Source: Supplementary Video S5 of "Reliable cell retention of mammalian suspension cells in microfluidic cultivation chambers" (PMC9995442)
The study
The authors culture CHO-K1 suspension cells (Chinese hamster ovary) in a PDMS-glass microfluidic device and compare two chamber designs: an earlier one with unblocked entrances (Design 1) and a new one with a PDMS barrier in each entrance (Design 2).

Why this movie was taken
It shows cultivation in Design 2, for comparison with a Design 1 movie. Three chambers are shown side by side; they are probably the three replicate colonies counted in the paper, but this is not stated. Each chamber is about 200 × 200 µm and about 10 µm high. The bright bars in the middle of the top and bottom walls are the barriers, 27 µm wide, with a 1.5 µm gap at each side. Cells were pushed past them under pressure during loading. Supply channels beyond the entrances are constantly perfused with medium. Phase contrast, 40× objective, no fluorescent marker, 37 °C, one image every 20 min. The printed clock (read as h:min) runs from 00:00 to 100:00. Scale bar 30 µm.

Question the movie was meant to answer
What happens to the number and position of cells in each chamber during long cultivation, and do any cells pass the entrances?

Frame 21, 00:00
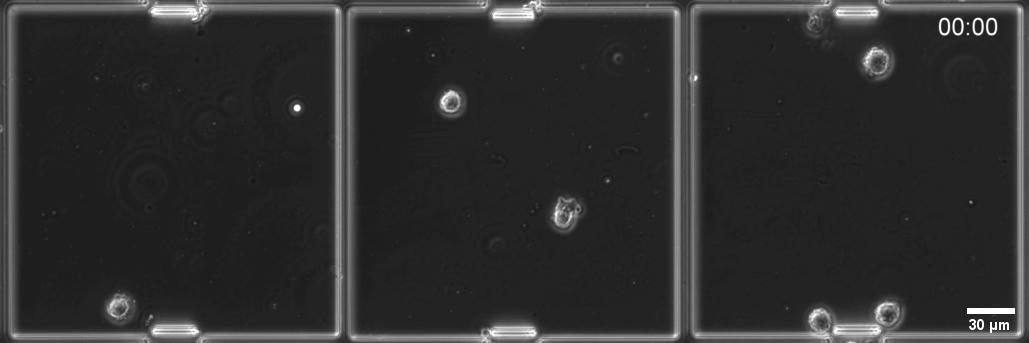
CHO-K1 suspension cells grow as rounded, weakly adherent single cells, so little anchors them except the chamber itself. Each cell here measures roughly 15 µm across in a chamber about 10 µm high, so the cells are probably slightly flattened between floor and ceiling and held in a single layer. Medium perfuses the supply channels, and nutrients and waste probably reach and leave the cells mainly by diffusion through the entrances. The 1.5 µm gaps beside each barrier should let solutes through but would demand extreme deformation of a cell, with the stiff nucleus as the likely limit; loading pressure supplied that force. The experiment asks whether dividing, moving cells stay inside once that pressure is gone, so that a change in number reflects division and death rather than traffic.

The colonies are now at founder stage. The left chamber holds one cell, the middle two, and the right three clear cells, two of them beside the lower barrier. A fainter, ragged body at the right chamber's upper entrance may be a damaged cell or remnant. Most founders are round and phase-bright at the rim, consistent with intact cells, but the lower cell in the middle chamber has an irregular, lobed outline, perhaps blebbing after the squeeze of loading. One frame cannot show whether it will recover.

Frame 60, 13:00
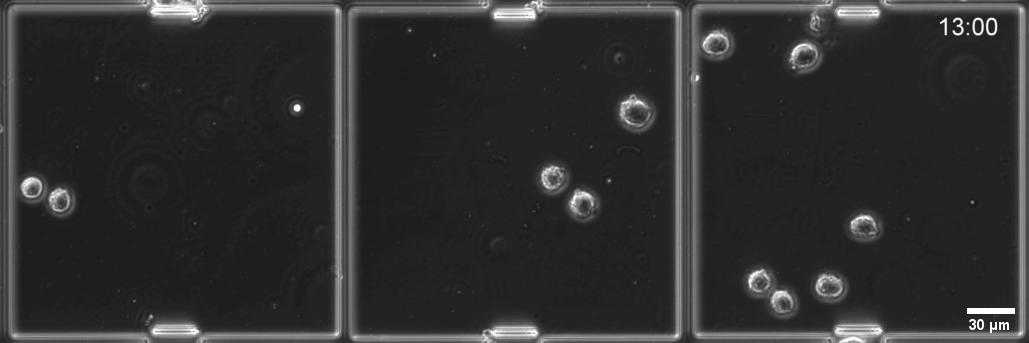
The founders have entered the cell cycle, and the counts rise from one to two, two to three and three to six. In the right chamber, the upper cell pinches into a doublet around 04:20, a smooth pair of daughters appears near the lower entrance by 08:40, and the other cell there divides by 12:00. The left founder enlarges and rounds by 10:40, then is two cells by 11:20. The staggered timing suggests unsynchronised cycles.

The lobed middle founder recovers fully: it is round by 00:40, turns large and smooth by 09:00 and has made two daughters by 09:40. The other founder touches it but stays ruffled and undivided, and keeps growing. Cells that wander and live on keep changing their outlines, so blebs or protrusions may reflect active cortical actomyosin rather than injury. Cells wander in different directions, arguing against bulk flow carrying them. The ragged body at the upper entrance stays put, supporting a remnant.

Division accounts for every gain, and no crossing is visible. A rounded edge outside the right lower barrier may be a cell in the supply channel.

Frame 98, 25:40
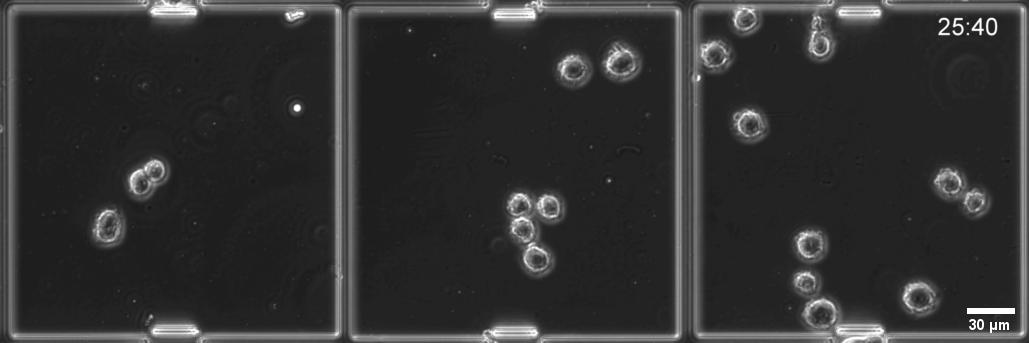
The colonies are in a second round of division, and the counts rise from two to three, three to six and six to ten. The large middle cell finally divides by 15:40; its two neighbours follow by 21:20 and 23:00, and one left cell by 25:00. In the right chamber, the two upper sisters, born around 04:20, divide by 19:00 and 19:40, so they have kept similar cycle times. Birth-to-division times of very roughly 11 to 15 h suggest that nutrient supply through the narrowed entrances is not yet limiting. Mothers are enlarged before dividing and daughters are small, as expected if growth is coupled to the cycle.

Sisters often separate and wander, and cells carry ruffled, changing edges, probably reflecting active cortical motility. One right-chamber cell reaches the remnant at the upper entrance, and another has stayed against the lower barrier since about 21:20, yet neither is seen to pass. An angular shard lodged at the left chamber's upper barrier comes loose at 24:00 and settles inside along the wall by 24:40; its fixed shape marks it as debris, not an incoming cell. Division again accounts for the gains.

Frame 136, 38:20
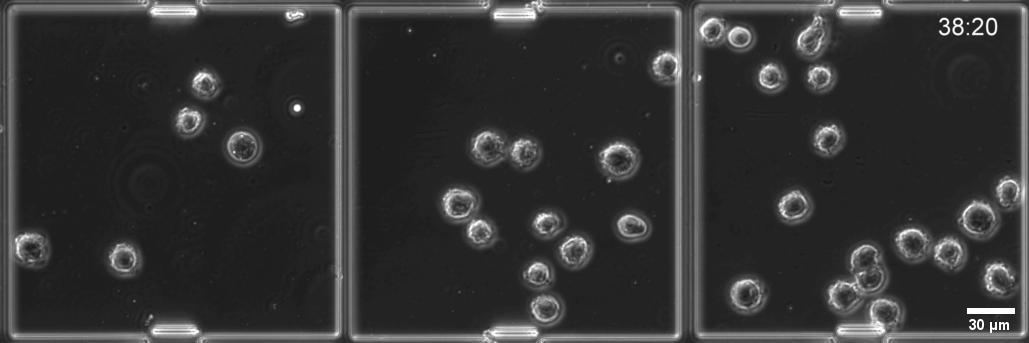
The colonies are still growing exponentially: the counts rise from three to five, six to eleven and ten to about seventeen. The combined total has risen by a similar factor (about 1.7 to 1.8) in each interval so far, a doubling time near 16 h. Nutrient exchange through the narrow gaps therefore does not appear limiting, even in the fullest chamber.

Dividing cells first become large, smooth and round, consistent with mitotic cortical stiffening. One left cell looks like this at 36:20 and is replaced by two small daughters by 38:20, when its neighbour, probably its sister born around 25:40, has rounded too. In the right chamber, two upper cells become doublets by 34:00 and a third by 36:20.

Cells move tens of micrometres within 2 h and form chains that soon break up, so cell–cell adhesion is probably weak. A right-chamber cell now stretches along the remnant at the upper entrance, and others touch the lower barrier, but none visibly passes. Division still explains the gains.

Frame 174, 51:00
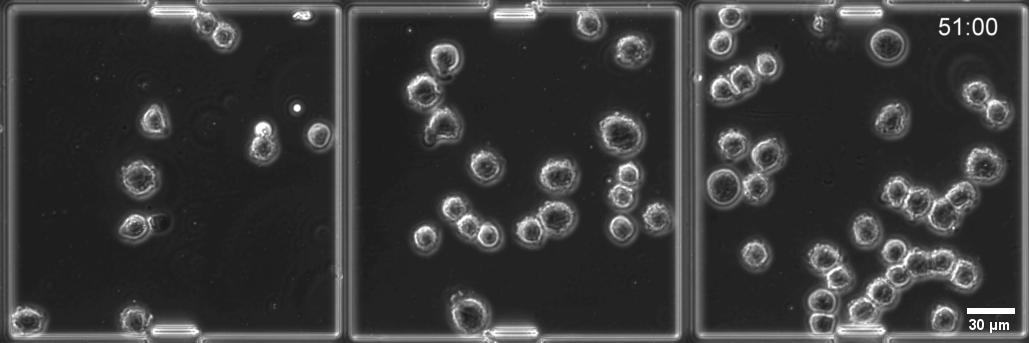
The colonies keep growing exponentially: intact cells rise from five to nine, eleven to about nineteen and seventeen to about 32. The total again rises about 1.8-fold, so nutrients still do not appear limiting and crowding does not visibly slow the cycle.

Some divisions go wrong. The left cell rounded by 38:20 stays smooth and round until 40:40, is distorted at 41:00 and is three unequal bodies by 41:20. This suggests prolonged mitosis followed by multipolar division. The two smallest products die: one turns very phase-bright by 47:20 and is a dark, lysed ghost by 50:40, and the other brightens by 49:40. The largest stays intact, with the ghost at its side. In the right chamber, a fresh doublet born by 39:20 merges into one lobed outline at 40:20 and remains so for hours, so its cleavage may have failed, although overlapping sisters could look alike. A middle-chamber cell by the lower barrier rounds up at 44:40, about 25 µm wide, but is ruffled and still single by 45:20, perhaps leaving mitosis undivided. Scattered among normal divisions, these suggest intrinsic errors rather than a poor medium.

The cell stretched along the remnant in the right chamber pulls away by 42:40. No passage is visible.

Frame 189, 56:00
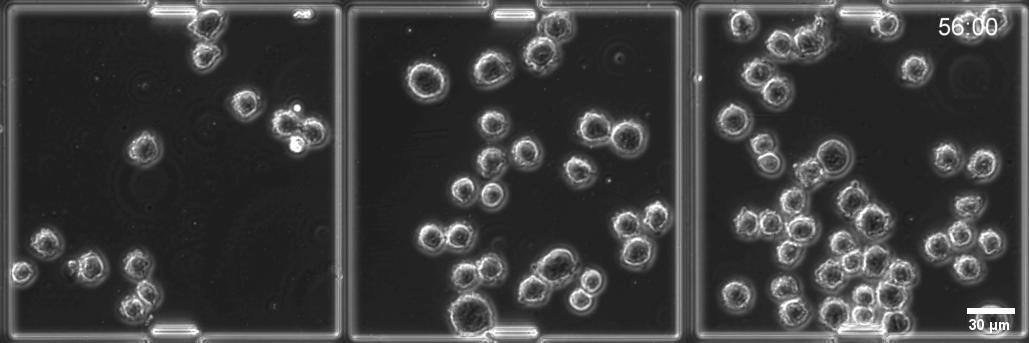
The colonies are still growing without obvious slowing: intact cells rise from nine to twelve, about 19 to 24 and about 32 to 42. That 1.3-fold gain in 5 h implies a doubling time of roughly 13–16 h, so solute exchange still appears to keep pace with demand.

Mitosis is brief here. A smooth, round right-chamber cell at 52:00 is two small daughters by 52:40, and their edges soon roughen, as expected when cortical protrusion resumes. Great size does not prevent division: a middle-chamber giant near the side wall is smooth and nearly 30 µm wide at 55:00 and is two large daughters by 55:20. Three divisions explain the left chamber's gain, so the earlier faulty division did not stop its neighbours cycling. The bright dead body travels with living cells, probably stuck to them, while the ghost fades.

The middle-chamber cell that rounded at 44:40 without dividing has stayed by the lower barrier and is also nearly 30 µm wide. Leaving mitosis uncleaved would explain this, but is unproven. Right-chamber cells crowd that chamber's lower entrance, yet none visibly passes.

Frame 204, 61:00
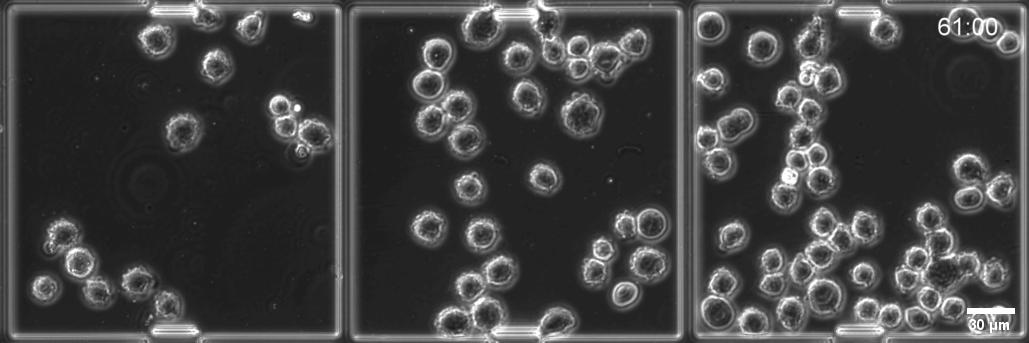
The colonies are still expanding by division, and cell death remains rare: intact cells rise from 12 to 14, 24 to about 30 and about 42 to 50. The 1.2-fold gain suggests a doubling time nearer 19 h, but crowding and the short interval make this too uncertain to call a slowdown.

The giant cell beside the middle chamber's lower barrier is smooth at 56:20 and two adjacent cells by 56:40, so any earlier failure to cleave did not permanently arrest it. Two more middle-chamber giants divide by 60:00 and 60:40. A large, smooth right-chamber cell also becomes a doublet by 56:40.

Two right-chamber cells are dying. One is a compact, intensely phase-bright body by 57:20 that moves with its neighbours; another, nearer the upper entrance, turns bright and lumpy by 60:40. Shrinkage and blebbing would fit apoptosis. The left chamber's remaining bright corpse dims from 57:00, probably as its membrane fails and its contents leak out.

Middle-chamber cells now press against both edges of the upper barrier, but none visibly passes.

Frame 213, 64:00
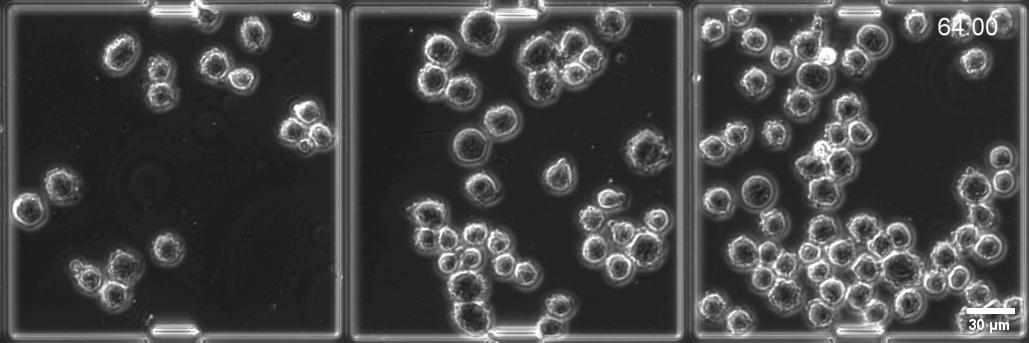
The colonies are in a burst of division: intact cells rise from 14 to about 16, 30 to 35 and 50 to nearly 60. The roughly 1.2-fold gain in 3 h suggests that the slower previous interval was counting noise or chance timing rather than a real slowdown.

A right-chamber cell caught furrowing at 61:00 is two daughters by 61:20. In the middle chamber, two large, smooth neighbours at 63:00 become two pairs of small cells by 63:20, so anaphase and cleavage fit within about 20 min. Large round cells in the right chamber at 64:00 are probably in mitosis too.

The lumpy dying cell in the right chamber condenses into a compact bright sphere by 61:20, as in apoptotic blebbing and shrinkage. It and the older corpse drift with living neighbours, which keep dividing.

At the middle chamber's upper barrier, the smaller cell at one edge, drawn toward the gap at 61:00, pulls back and leaves by 62:40. The large cell at the other edge stays lodged there throughout. Neither passes, so even hours of contact do not lead to escape.

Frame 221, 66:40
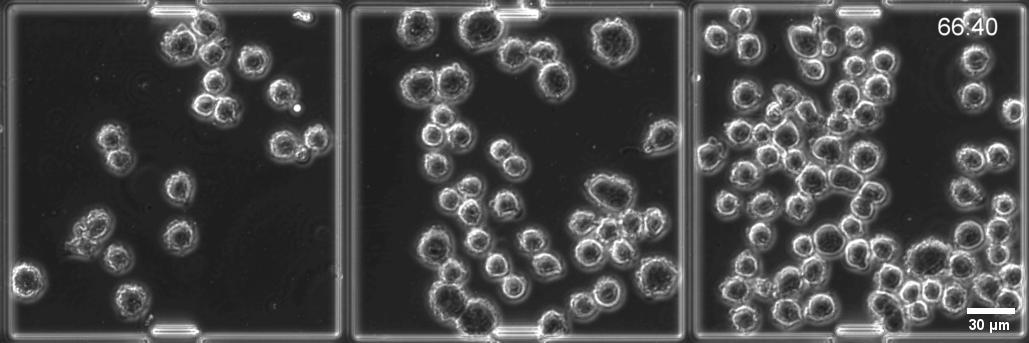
The colonies keep expanding through staggered mitoses: intact cells rise from about 16 to 19, 35 to 39 and nearly 60 to about 66. The roughly 1.1-fold gain is compatible with the earlier doubling time, so crowding still imposes no clear brake.

Three middle-chamber cells divide in turn. The smooth, round cell seen at 64:00 is a pair by 64:20. A second is round at 65:00, elongated and furrowing at 65:20, and two daughters by 65:40. A third follows by 66:20. In the left chamber, two smooth cells seen at 64:40 and 65:00 and another by the side wall divide by 66:00. Several very large, ruffled cells remain undivided; they could be polyploid, but nuclear content is not visible.

Both phase-bright corpses in the right chamber lose their brightness, one by about 65:40 and the other by 66:40, probably as their membranes fail and contents leak out (secondary necrosis).

The large cell stays lodged at the edge of the middle chamber's upper barrier and others touch the barriers, but none visibly passes.

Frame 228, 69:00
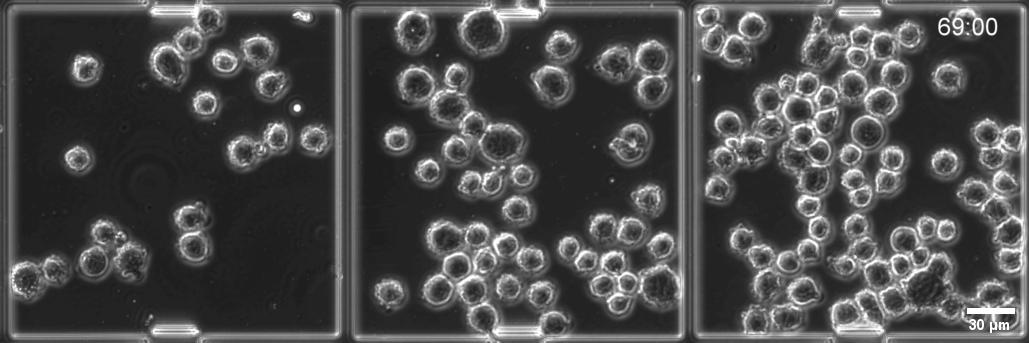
Even the oversized cells are completing division. In the middle chamber, the big cell near the upper corner loses its ruffles and is smooth and round by 68:00, then becomes two by 68:40. Two big neighbours to one side of the lower barrier appear to follow, one dividing by 68:20 and the other between 68:40 and 69:00. Large size therefore does not mean arrest; these cells may have grown longer before mitosis or be polyploid, which phase contrast cannot resolve.

A right-chamber giant behaves differently. It is roughly round at 68:00, then lobed and sprawling by 68:20 without visibly dividing. Spreading, mitotic exit without cleavage or fusion with a neighbour are all possible. Around it, furrowing and smooth cells resolve into small daughters by 67:00.

Counts reach about 43 in the middle chamber and 70 in the right, while the left stays near 18–19. With so few left-chamber cells, a short pause is expected by chance. No cell visibly passes an entrance.

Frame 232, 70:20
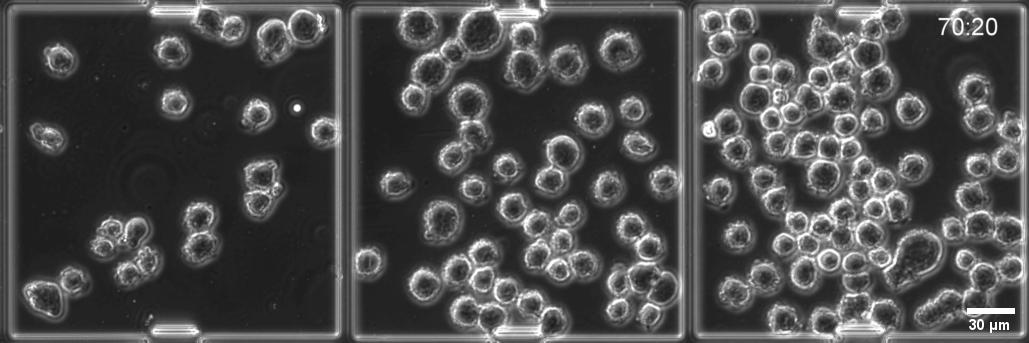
More oversized middle-chamber cells are entering mitosis and dividing. The central giant rounds up smoothly by 69:20 and has apparently become two cells, unequal in size, by 70:00. The giant in the lower corner sheds its ruffles by 69:40, stays smooth at 70:00 and is cleaved into two large, similar daughters by 70:20, among smaller neighbours. That cleavage looks bipolar; an unequal one would fit a displaced or abnormal spindle, but spindles cannot be seen. Other big cells, including the one lodged at the upper barrier's edge, remain undivided.

The right-chamber giant still does not cleave. It sprawls, then draws into a teardrop with a rounded body and narrow tail by 70:20, probably cortical contraction with a retracting rear. Another smooth cell divides normally by 69:20, while a compact phase-bright body near the side wall suggests another death.

In the left chamber, two divisions in one cluster by 69:40 end the pause. Counts reach about 21, 48 and 75, and no cell visibly passes an entrance.

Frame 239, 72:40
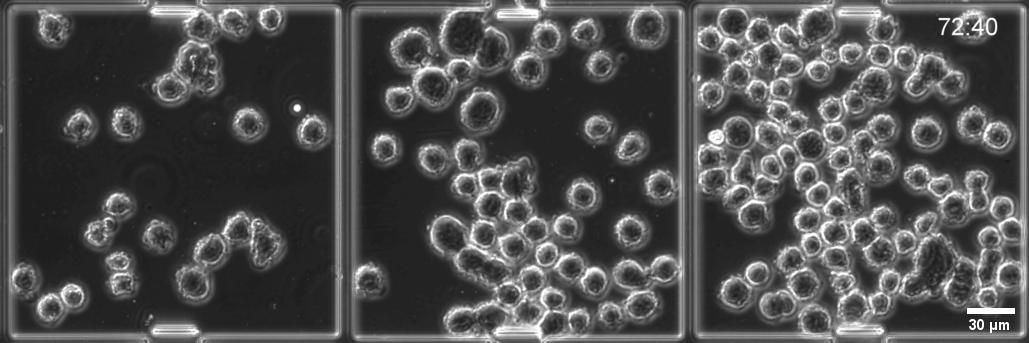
The colonies keep dividing, but a few giant cells grow or change shape without visibly cleaving. In the right chamber, a large, smooth cell at 71:20 is two small daughters by 72:00, while the left chamber's corner cell rounds up at 70:40 and leaves a small pair by 72:00. Counts reach roughly 22, 50 and just over 80, so growth shows no clear brake.

The right-chamber giant draws in its tail by 70:40, then lobes and sprawls again, so its teardrop shape was a passing phase of cortical contraction. The giant lodged for hours at the middle chamber's upper barrier spreads along it by 72:00 without passing.

In the left chamber, cells take up the shard that had lain against the upper wall since 24:40. A smooth cell touches it at 70:20, divides by 70:40, and one daughter carries it; by 72:40 it lies on or in a big, lobed cell. Phase contrast cannot tell sticking from engulfment. That cell could have formed by failed cytokinesis, mitotic slippage or fusion, or be neighbours overlapping.

The phase-bright corpse by the right side wall persists. No cell visibly passes an entrance, even while pressed against a barrier.

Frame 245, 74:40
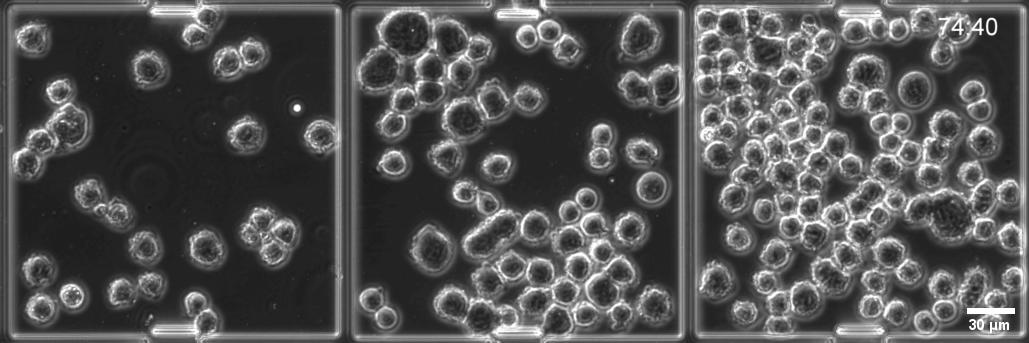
The colonies are still dividing, but mitosis now varies widely in length. A round left-chamber cell at 73:00 is two daughters by 73:20, and a round middle-chamber cell at 74:20 is a pair by 74:40. By contrast, one cell near a side wall of the middle chamber stays smooth and round from 73:00 to 74:40, possibly because its spindle checkpoint is unsatisfied. Another middle-chamber pair, born by 73:40, still meets at a pointed junction an hour later, probably a thin bridge awaiting abscission.

An oversized middle-chamber cell stays smooth from 73:20 to 74:00, then is two equal daughters with a flat wall between them by 74:20, so a giant can still divide evenly. The right-chamber giant keeps reshaping without cleaving, and the corpse by the side wall stays compact and bright. In the left chamber, the big lobed cell keeps the shard as it moves among its neighbours.

Counts reach roughly 26, 55 and 90. Two newborn pairs in the left chamber reach the upper and lower barrier edges, but none visibly passes.

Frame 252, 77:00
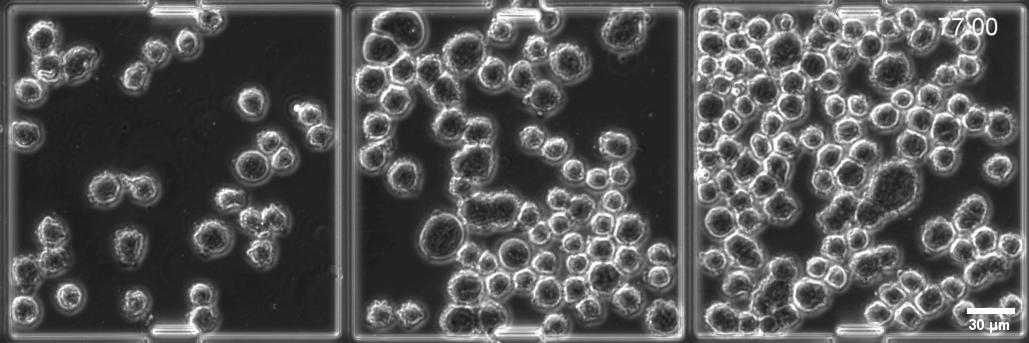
The checkpoint-delay idea gains support: the middle-chamber cell that stayed smooth and round from 73:00 is still so at 75:00, then becomes two similar daughters by 75:20. After at least 2 h in apparent mitosis, the cell still completed what looks like a bipolar division, consistent with a spindle that was slow to align rather than irreparably faulty.

Oversized middle-chamber cells also keep cleaving. One beside the corner giant is smooth at 75:00 and apparently paired by 75:20. A central one rounds up by 76:00 and splits by 76:20, and the corner giant itself appears divided by 77:00. The right-chamber giant only bends, lobes and draws into an oval. In the left chamber, the large cell carrying the shard is round by 76:00 and gives way to two or three angular cells by 76:20, one of which keeps the shard. That could be a division or the parting of overlapping cells.

Counts reach roughly 30, 60 and 100, compatible with the earlier doubling time. Cells still linger at the barrier edges, but none visibly passes.

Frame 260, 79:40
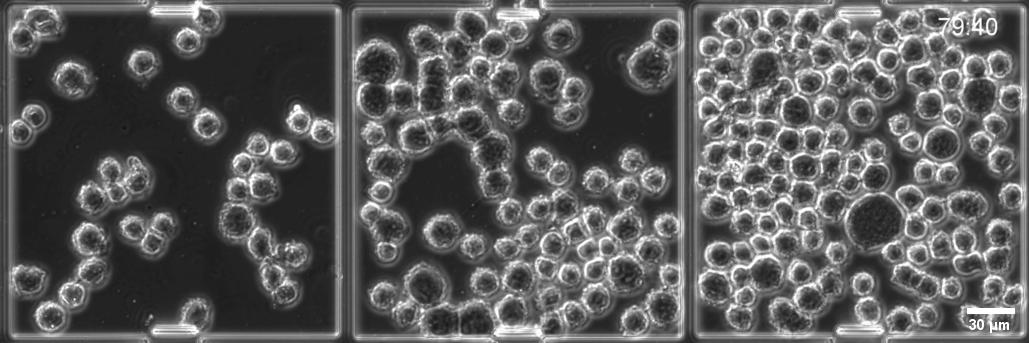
The right-chamber giant, which has reshaped for hours without cleaving, now appears to be entering mitosis. It draws in its lobe to become round but still ruffled by 78:00, then is abruptly smooth at 79:40, nearly 35 µm across. Curved lines visible inside it at 79:20 have given way to an even, granular interior, perhaps because its nuclear envelopes have broken down, although they could equally have been surface folds. If this is mitosis, the cell is not permanently arrested; whether it can cleave remains open.

A smooth, oversized middle-chamber cell splits into two large daughters by 77:20. Normal-sized cells keep cycling too: in the left chamber, two smooth, round cells at 78:20 give way to small pairs by 78:40, and a right-chamber cell, round at 77:20, is two by 78:00.

Counts reach roughly 34, 66 and 110. This still fits exponential growth, though right-chamber crowding makes its count uncertain. No cell visibly passes an entrance.

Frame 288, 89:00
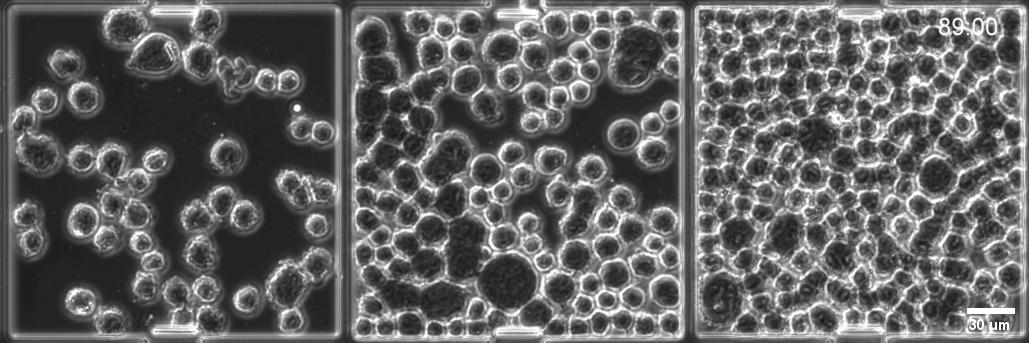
The right-hand colony has now outgrown its open space, making this the strictest test of confinement so far. By 84:20 its cells nearly tile the floor, and by 89:00 they fill it with flattened, polygonal contacts and some apparent overlap. Even with cells packed against both barriers, none visibly passes; the nucleus probably still cannot fit through the gaps without the loading pressure. Bright, fragmented debris by 87:20 and 89:00 indicates some death, but not general collapse.

The right-chamber giant that rounded up at 79:40 does cleave. It is still smooth at 80:00, creased by internal lines at 80:20 and two large adjoining cells, each about 20 µm across, by 80:40. Hours of reshaping therefore did not mean permanent arrest. Another giant, near the middle chamber's lower barrier, is smooth and about 35 µm across at 89:00, probably in mitosis.

Counts reach roughly 46, 105 and 200, the last very uncertain. The left chamber's slower gain cannot reflect crowding, since it retains ample space. There, a large teardrop cell near the upper wall carries the shard, and a crumpled, lobed neighbour is either overlapping cells or beginning to die.

